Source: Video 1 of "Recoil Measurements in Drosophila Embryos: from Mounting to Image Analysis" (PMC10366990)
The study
A methods paper on cutting the actin cytoskeleton in living Drosophila embryos with a pulsed infrared laser and measuring how the surrounding signal moves, as a way to estimate tension. The example is the terminal cell of the tracheal (respiratory) system, at about embryonic stage 15.

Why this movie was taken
It illustrates the calibration of laser settings. The tip of a terminal cell is filmed by confocal microscopy. The matching figure gives the marker as the actin-binding domain of Utrophin fused to GFP, driven by btl-gal4, which reports actin; the signal appears dark on a light background. The black box marks the region targeted by the laser. The caption lists part A (settings the authors consider adequate) and part B (laser power they consider excessive). The sampled frames show one unlabelled panel, so the parts may play one after the other, with the clock possibly restarting; this is unsure. The protocol places the cut after about five frames. The clock reads 00:00 in the first frame and 01:49 in the last (mm:ss). Scale bar 5 µm.

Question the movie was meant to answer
What happens to the actin signal in and around the boxed region after laser exposure, and does it differ between the two laser settings?

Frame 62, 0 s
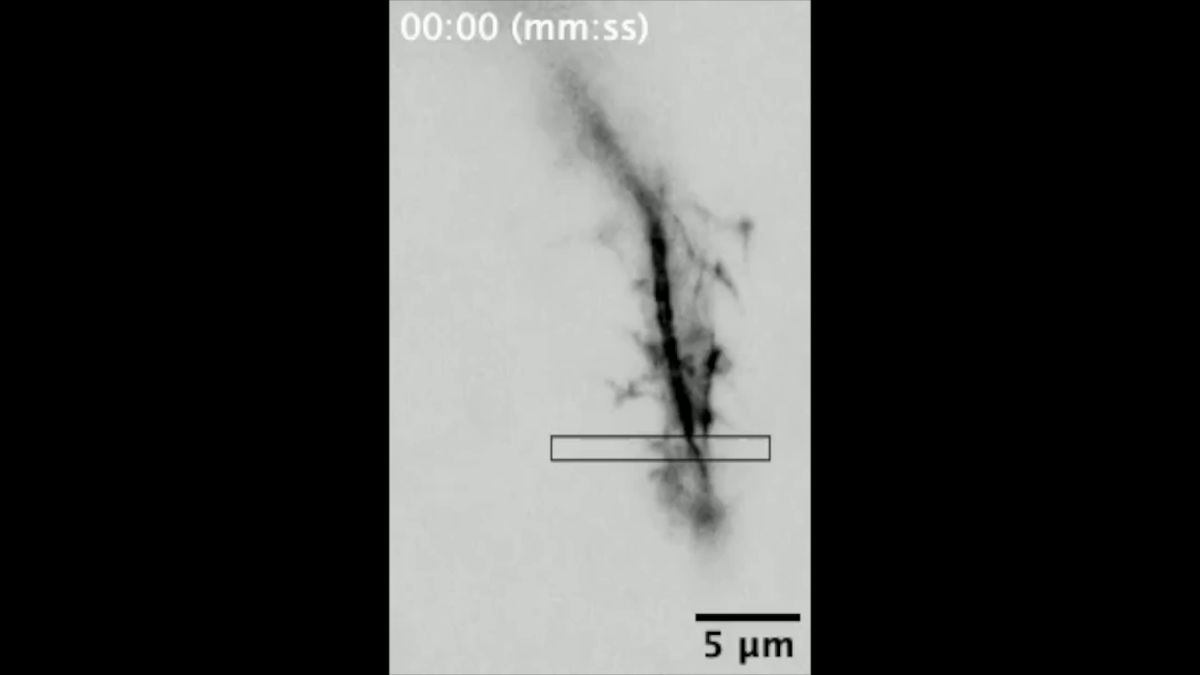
A tracheal terminal cell is extending a branch through the embryo, and its actin skeleton is still intact before the cut. From other work, this single cell migrates and elongates while growing a membrane-lined tube inside its own cytoplasm, which will later carry gas to target tissues. Actin lines that tube's apical membrane, underlies the outer basal cortex, and fills the filopodia that explore and adhere ahead of and beside the branch. A dense actin core also sits at the tip, in front of the growing tube, and the basal actin helps align the tube with the branch [PMC7661041].

Utrophin-GFP reports filamentous actin here. The dense axial cable is probably the actin around the subcellular tube further back, but its solid distal taper could be the actin core ahead of the tube. It thins to a strand just where it enters the target box, then continues into a fainter, diffuse actin meshwork at the tip. A second, shorter actin-rich strand runs alongside, and fine, sometimes branched protrusions project from the flanks, consistent with an exploring cell.

The box therefore spans the strand joining cable to tip. If that link carries tension, severing it should make the actin on either side retract within seconds; signal loss without displacement could be mere bleaching. One still frame cannot show whether the strand is under load.

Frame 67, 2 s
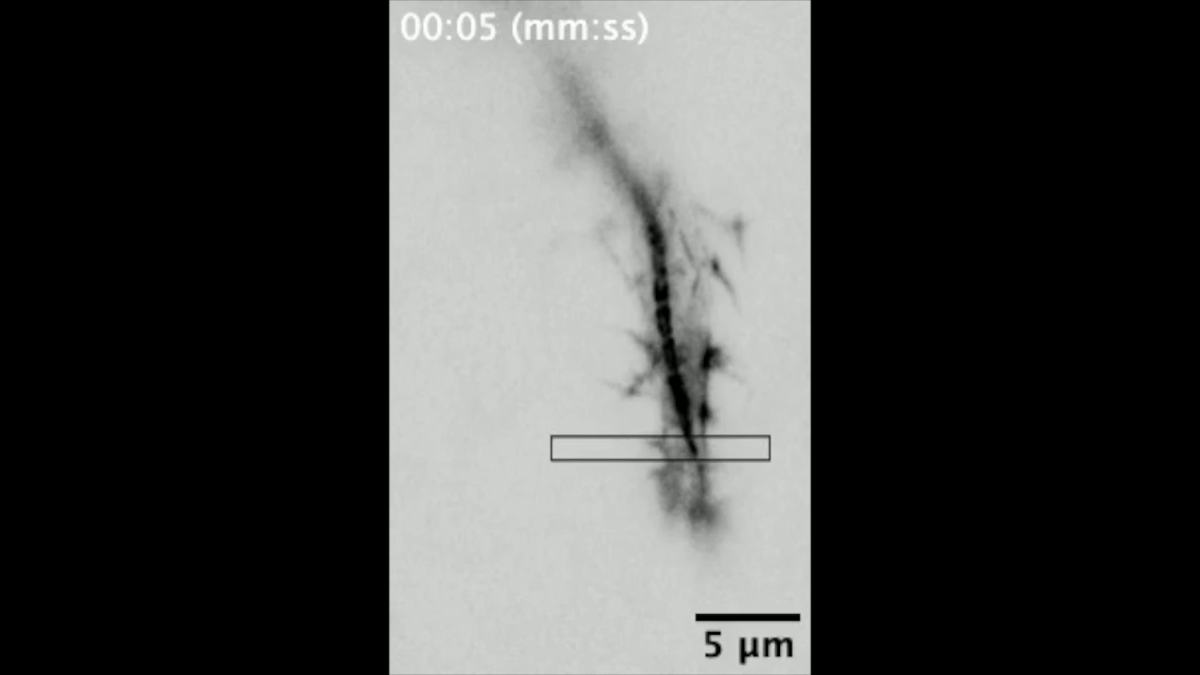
The terminal cell is still in its pre-cut state by the movie's clock (00:05), and its protrusions are remodelling while its main actin structures hold their layout. The branched protrusion on one flank loses part of its outer fork, and neighbouring fine projections change shape over about five seconds. This probably reflects filopodial actin growing, shrinking and bending, although thin processes can also slip out of the focal plane.

The axial actin looks more beaded, which could mean unevenly spaced actin along the tube or simply a slightly different optical section. Within the box, the dense cable reaches about halfway across and the strand beyond it is fainter, but the ends have not sprung apart and no gap has been cleared. That argues against a cut so far. Small shifts shared by several structures look like whole-cell or embryo movement, and this baseline motion must be discounted when judging any later recoil.

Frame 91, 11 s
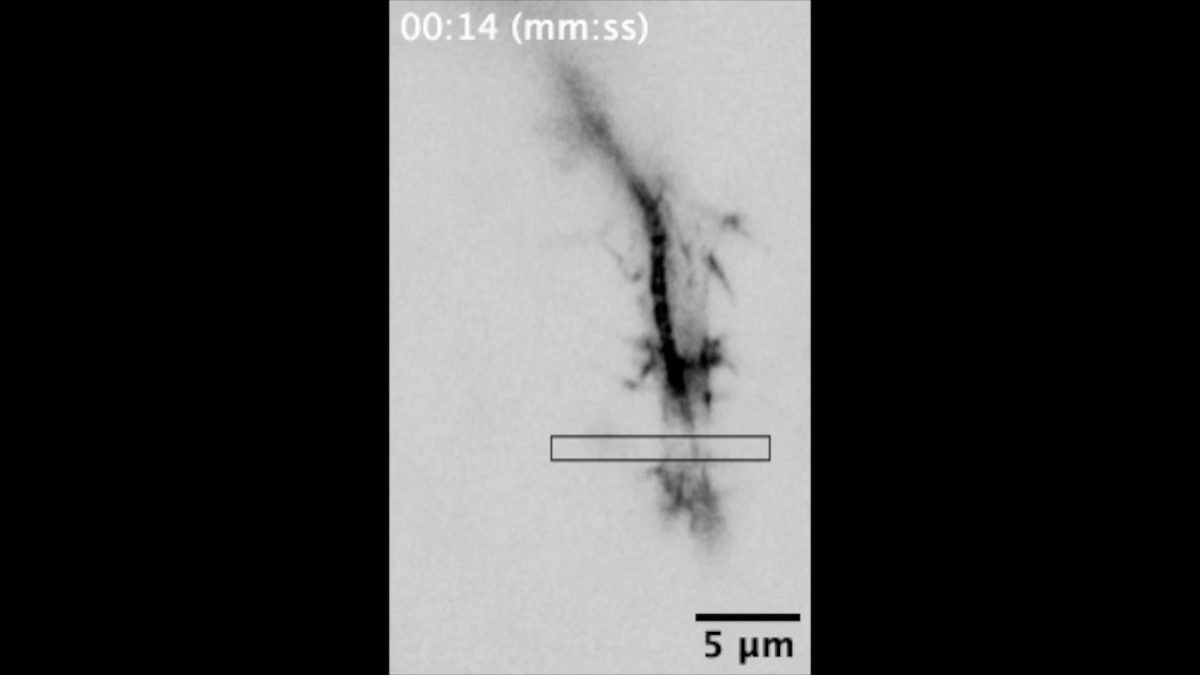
The terminal cell's axial actin has been severed, and its distal few micrometres on the cell-body side have shortened. Until 00:11 the cable still ran through the box. One interval later, at 00:14, the box has lost about two thirds of its signal and the dense cable ends bluntly about 3 µm back toward the cell body. The loss extends well beyond the box on the cell-body side but hardly beyond it toward the tip. That asymmetry and the thicker new cable end fit retraction better than bleaching alone.

The retraction is local, however. The flank protrusions and the cable's bands behind the new end shift by about 0.1 µm or less, so the whole cable has not slid back. The modest signal gain at the stump accounts for little of what was lost, although the densest actin is too saturated on display for a full balance. The cable's end was probably under tension, with the rest anchored along its length; laser removal or disassembly of actin could explain part of the 3 µm.

The tip meshwork moves by no more than about 0.05 µm, perhaps held by adhesions or carrying little load. Faint strands still cross the box, so some cortex or residual actin may survive. A link between the cable and one flank, faint before the cut, is now denser, possibly from actin compacting there. The change fell within about three seconds, too fast to resolve an initial speed.

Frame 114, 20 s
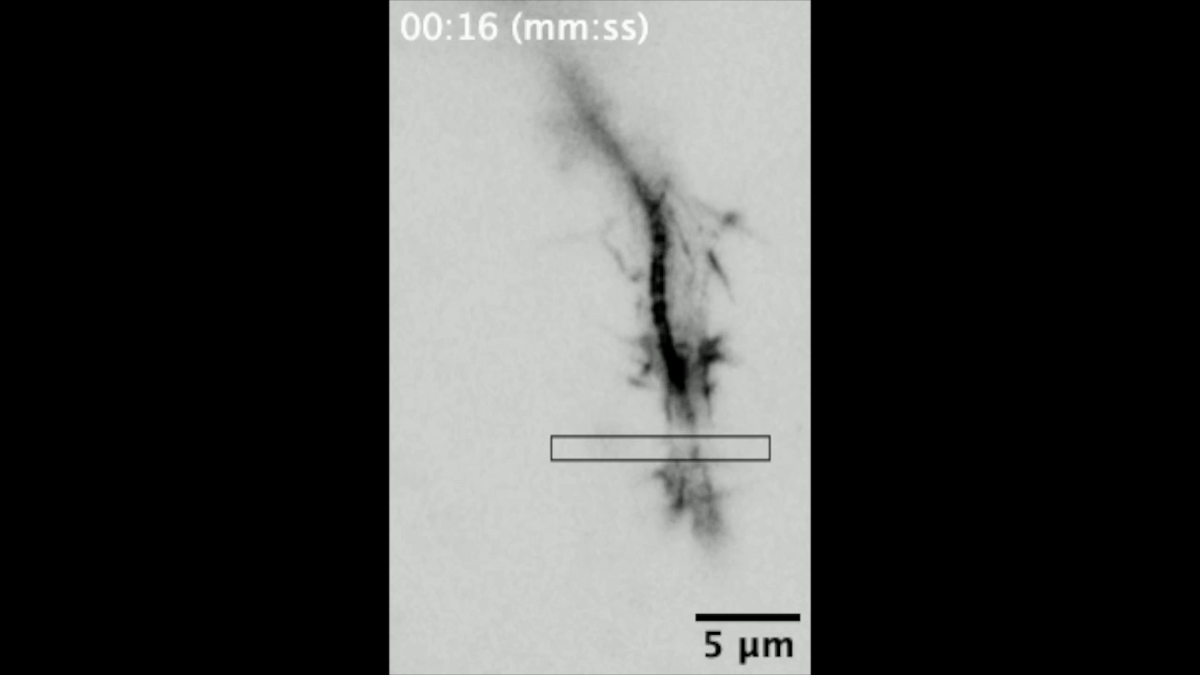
The severed cable has nearly stopped recoiling: by 00:16 its blunt end sits within a fraction of a micron of where it was at 00:14. Fast displacement followed by a near-plateau is what a tensed, viscoelastic structure would show once its stored tension is spent and cytoplasmic drag and remaining attachments hold it.

The dense bridge between the cable and one flank has gone, leaving a short stub on the cable and a compact actin cluster opposite. The bridge was therefore short-lived, not stable compacted actin; it may have detached, disassembled or left the focal plane.

Fine parallel strands still run from the cut end toward the box, probably residual cortical actin, so the branch does not look fully severed. The tip meshwork largely holds its place. Further back, the cable keeps its banded, pale-cored look, supporting actin around a tube, and fine projections persist. Actin has not visibly refilled the gap, and no dense repair ring has formed there.

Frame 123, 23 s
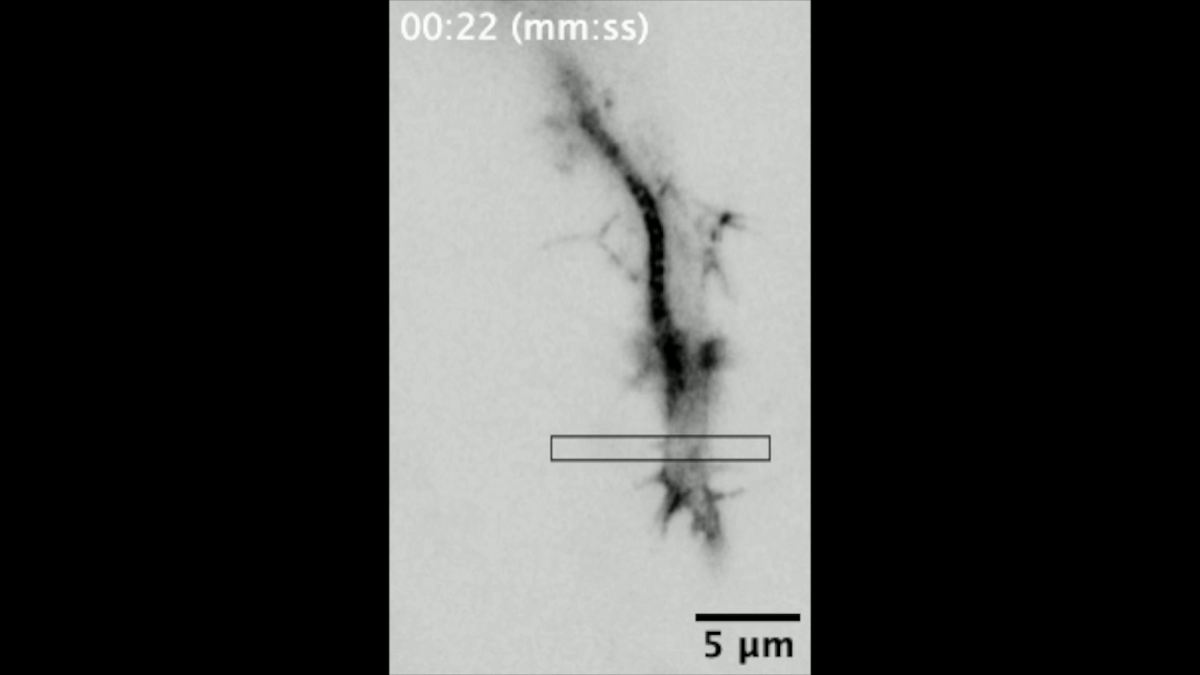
The severed cable holds its recoiled position through 00:22, so the tension released by the cut appears largely spent. Its dense end stays about where it was at 00:16, with no fresh retraction and no clear regrowth toward the tip.

Between the cable end and the tip, a faint actin sheath now spans the box, densest along its two edges. This looks like the cell's cortex seen in optical section, and strengthens the view that the laser cut the inner cable while leaving the branch continuous. Some new cortical actin could be assembling, but the proximal cable and tip sharpen together while the cut end blurs, so a shift in focal plane probably explains much of the gain.

That shift also reveals the cable's beaded actin further toward the cell body, suggesting that its organisation around the tube survives there. The tip keeps spiky projections and has not collapsed; a lance-like flank projection fades and appears forked by 00:22, through remodelling or focus.

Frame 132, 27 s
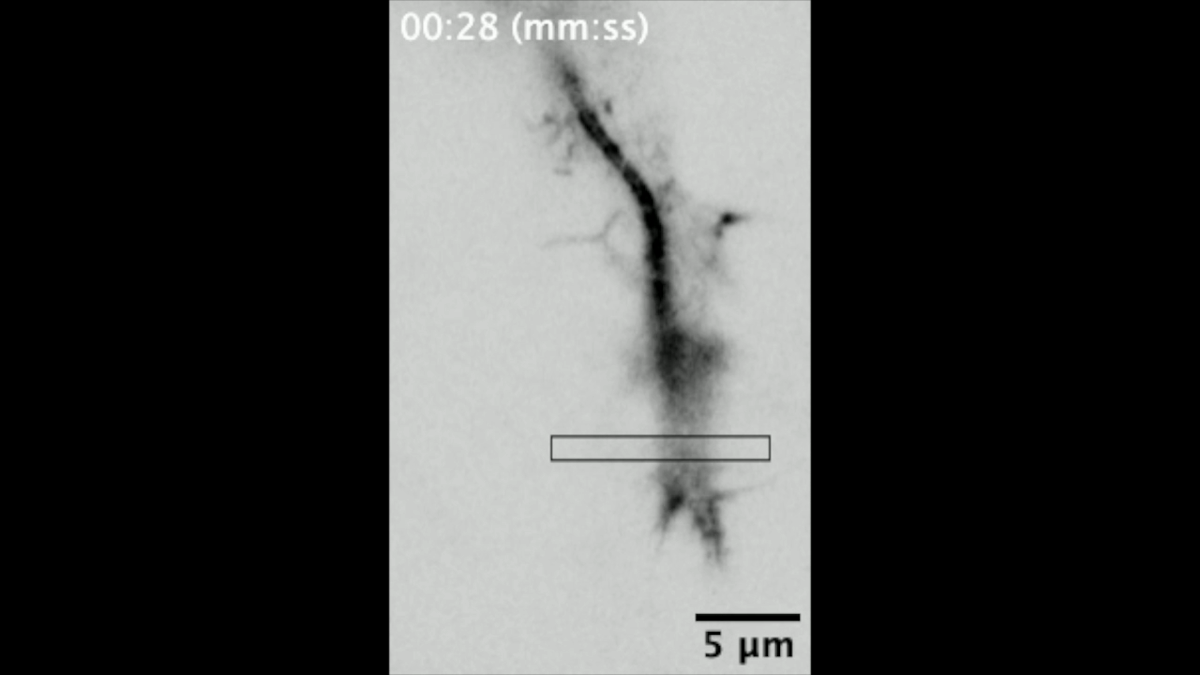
The severed cable still shows no sign of regrowing toward the tip by 00:28, but the actin at its cut end has become less compact. The dense stump and the separate flank cluster, distinct through 00:25, now merge into one broad, diffuse patch in roughly the same place. Actin may be loosening or spreading into the nearby cortex. However, fine protrusions near the cell body sharpen as the cut end softens, so a tilt or shift through the focal plane explains at least part of this, and I would not read it as renewed recoil.

The sheath across the box stays continuous but faint, without a dense repair band. The forked tip keeps its place and shape, and one thin side projection now reaches about 1.5 µm further, consistent with a filopodium still extending, unless it simply came into focus.

The lance-like flank projection fades to a diffuse smudge, so its forked look at 00:22 can be neither confirmed nor dismissed. Its neighbour, a protrusion with a dense actin body, stays sharp and draws its two fine prongs into one, a plausible filopodial rearrangement.

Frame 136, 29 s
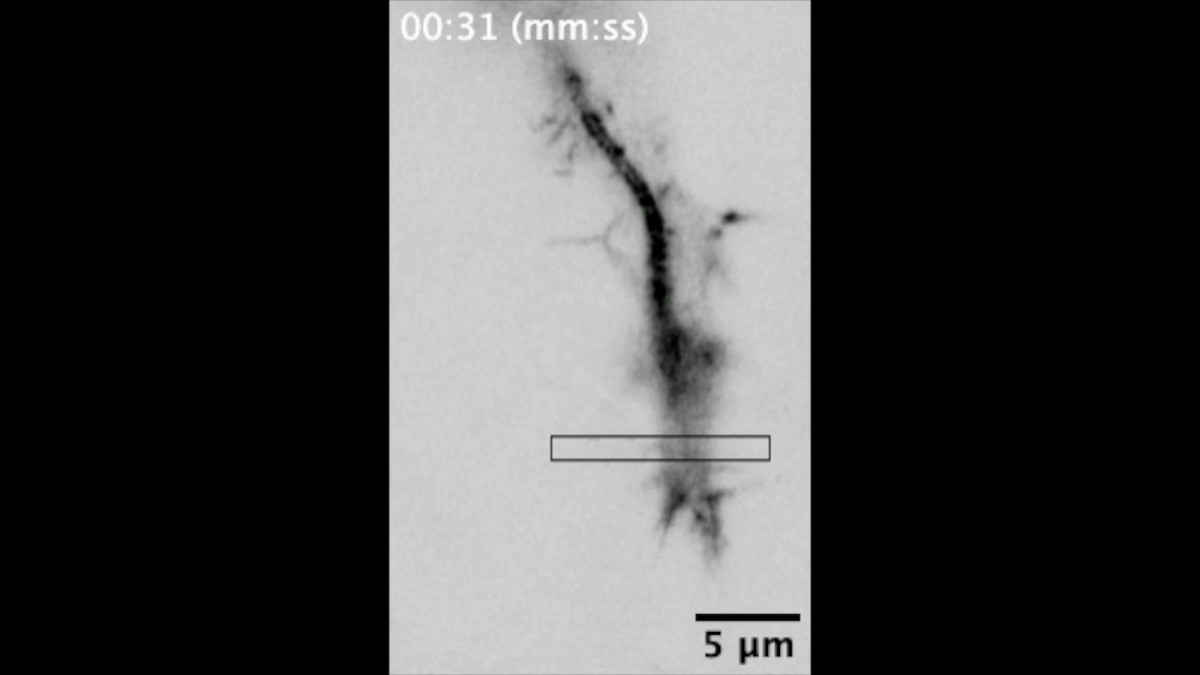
The severed cable remains at its recoil plateau: its dense end shows no clear advance or retreat between 00:28 and 00:31, and no dense actin band has bridged the gap. Whatever holds the cable there, probably cytoplasmic drag plus surviving links to the cortex, is balancing any remaining pull.

The stump and flank cluster are again partly distinct, with a paler cleft between them. This weakens my earlier suggestion that actin was loosening or spreading there; a focal shift explains the temporary merging better. Further back, the cable again resolves into two dense edges around a paler core with fine cross-banding, as expected if actin still encases the subcellular tube away from the cut.

The faint sheath still connects to the forked tip, which stays in place. The tip's thin side projection has dimmed toward its end, so it may have retracted or left focus, and its apparent extension at 00:28 was not sustained.

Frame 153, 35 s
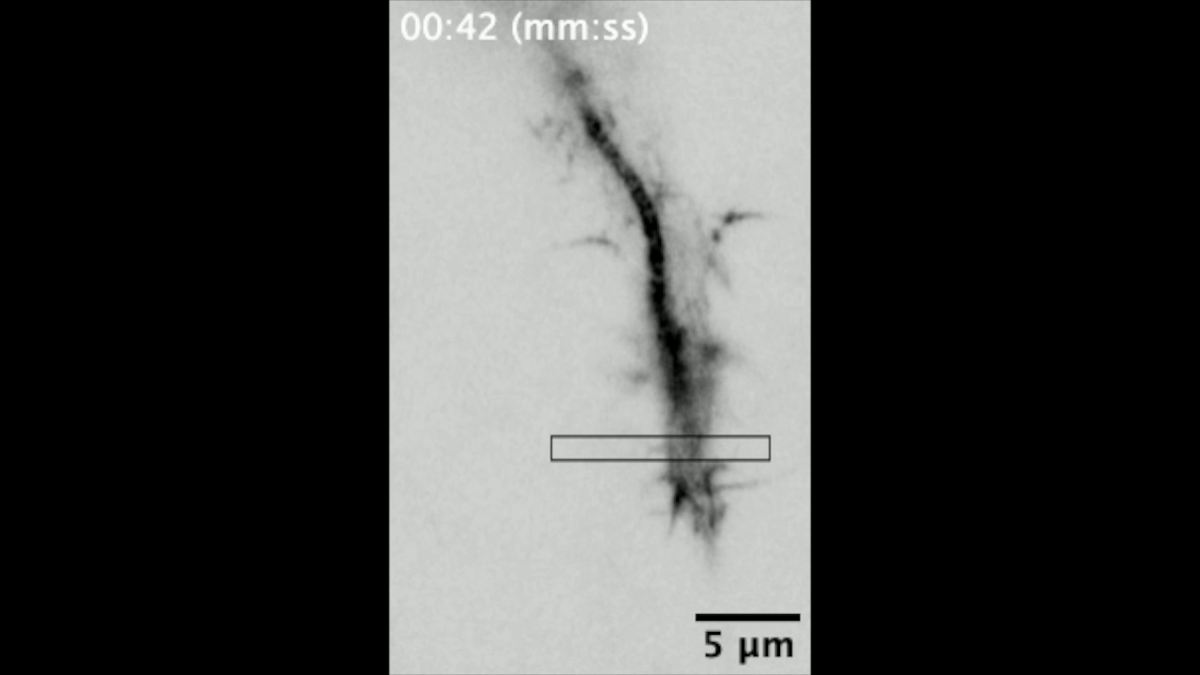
The severed cable is no longer simply holding its recoil plateau: its dense actin now tapers roughly 0.5–1 µm further toward the box by 00:42, gradually and mostly after 00:36. The neighbouring flank cluster barely moves, so whole-cell drift does not explain it. Actin may be reassembling along the cut end or being drawn distally. However, the cortical strands alongside the cable sharpen over the same period, so a changing optical section probably contributes.

Across the box, the faint sheath becomes slightly narrower and more streaked lengthwise, suggesting actin strands aligned with the branch, though no compact repair band has formed. The tip's side projection and fork base shift a few tenths of a micron toward the cell body, and one prong shortens, which could be mild contraction between tip and stump.

The branched flank protrusion progressively loses its fork and visible link to the branch, leaving one curved strand, consistent with filopodial remodelling or its base leaving focus.

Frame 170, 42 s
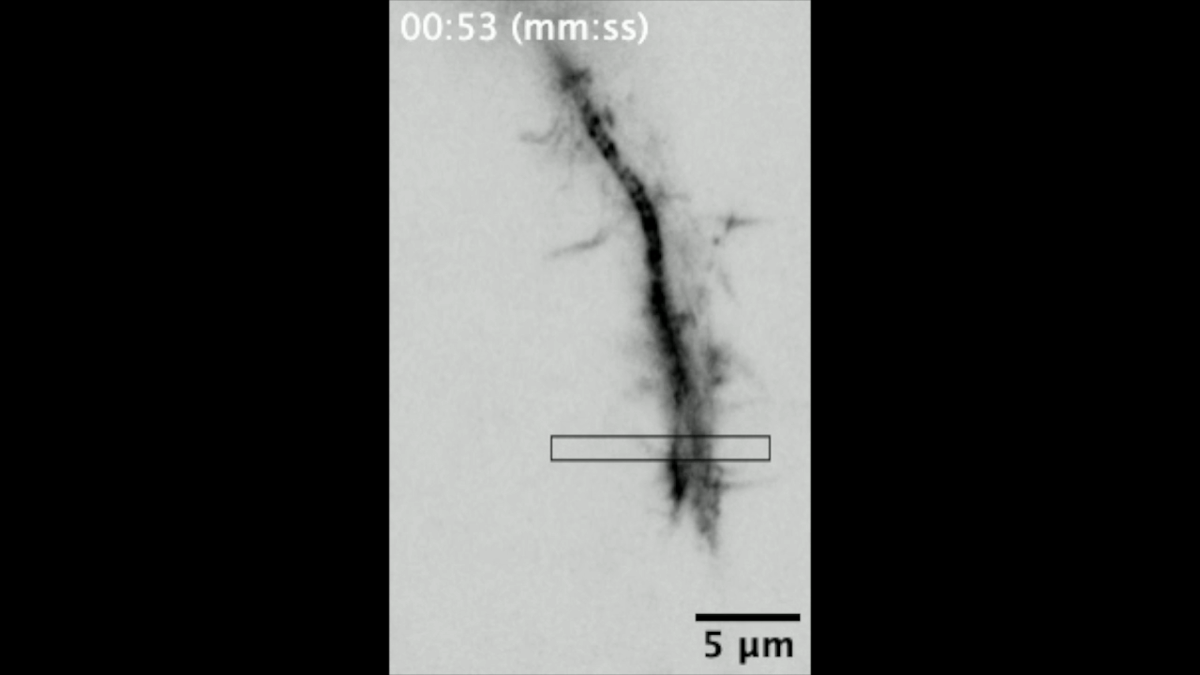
The terminal cell appears to be rebuilding actin continuity across the cut. Dense actin now approaches the wound from both sides, narrowing the sparse stretch from roughly 4 µm to about 2 µm by 00:53. The blunt stump slims into a taper reaching slightly further distally, while actin along one edge of the tip thickens back into the box, most clearly from 00:47 onward.

The tip's side projection and the ends of the fork stay nearly in place, so the tip has not simply been pulled back to the stump. New filament assembly or alignment of surviving cortical strands is more likely. I cannot yet call this a restored cable: a paler, streaked stretch remains, and changing focus may contribute.

The flank cluster loosens into a more diffuse, elongated patch. The curved strand left by the branched flank protrusion, nearly straight out at 00:42, slopes outward and distally from 00:45 and holds that angle, suggesting a pivoting filopodium. The lance-like projection on the other flank keeps its direction and only grows fainter.

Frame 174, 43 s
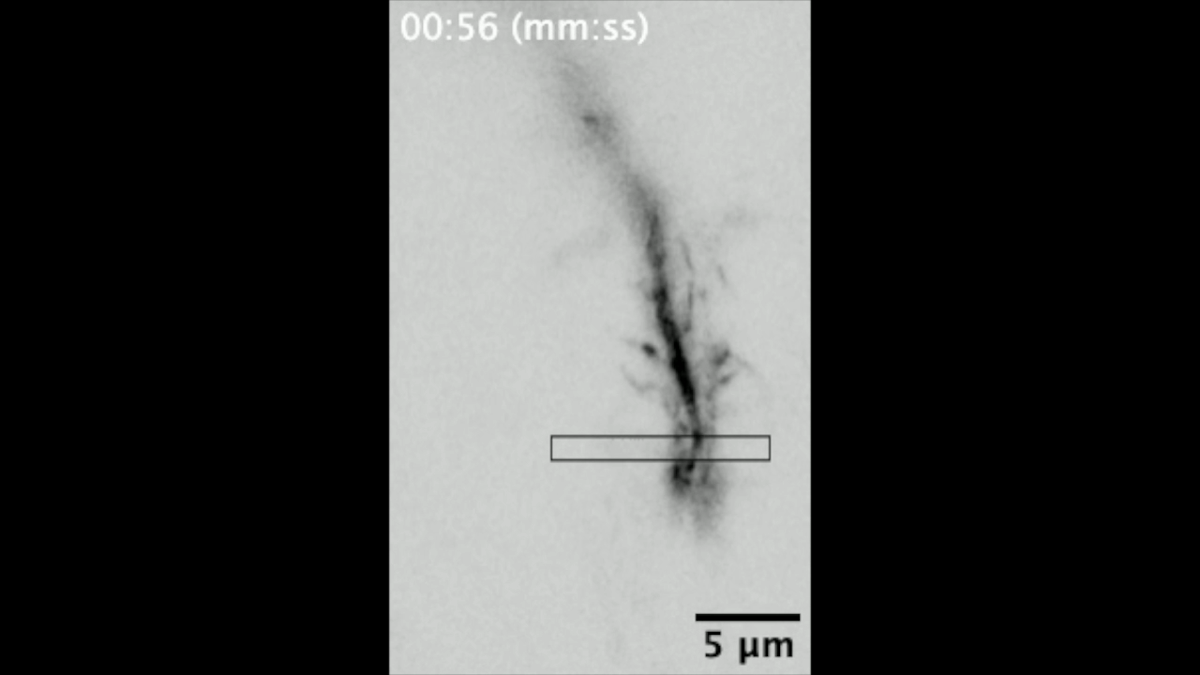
The terminal cell now shows a thin, dense actin strand running from the severed stump into the laser box, almost meeting dense actin at the tip. The strand reaches roughly 1.5–2 µm beyond the stump's dense end at 00:53. However, the proximal cable, its cross-banding and the outward-sloping flank strand all blur together while structures around the cut sharpen, an abrupt change much larger than between earlier images. So the optical section has moved to another depth, and proximal actin has not been lost.

The strand may have formed earlier at a level not being imaged, so the 2 µm gap at 00:53 was partly a matter of depth. Yet this section resembles the early one, with its blurred proximal branch and sharp flanks near the cut. Just after the cut, at 00:16, that level held only faint strands in the box; its signal there is now about twice as high although the proximal branch is dimmer. That favours actin genuinely returning across the cut, by assembly or by alignment of cortical strands, over a dense strand that had survived all along. The depths may still differ slightly.

At the tip, actin resolves into clumps and short strands linked back toward the box. The fork's loss of definition is probably defocus rather than retraction. A knobbed protrusion and a curved one beside the stump show that filopodia persist near the wound.

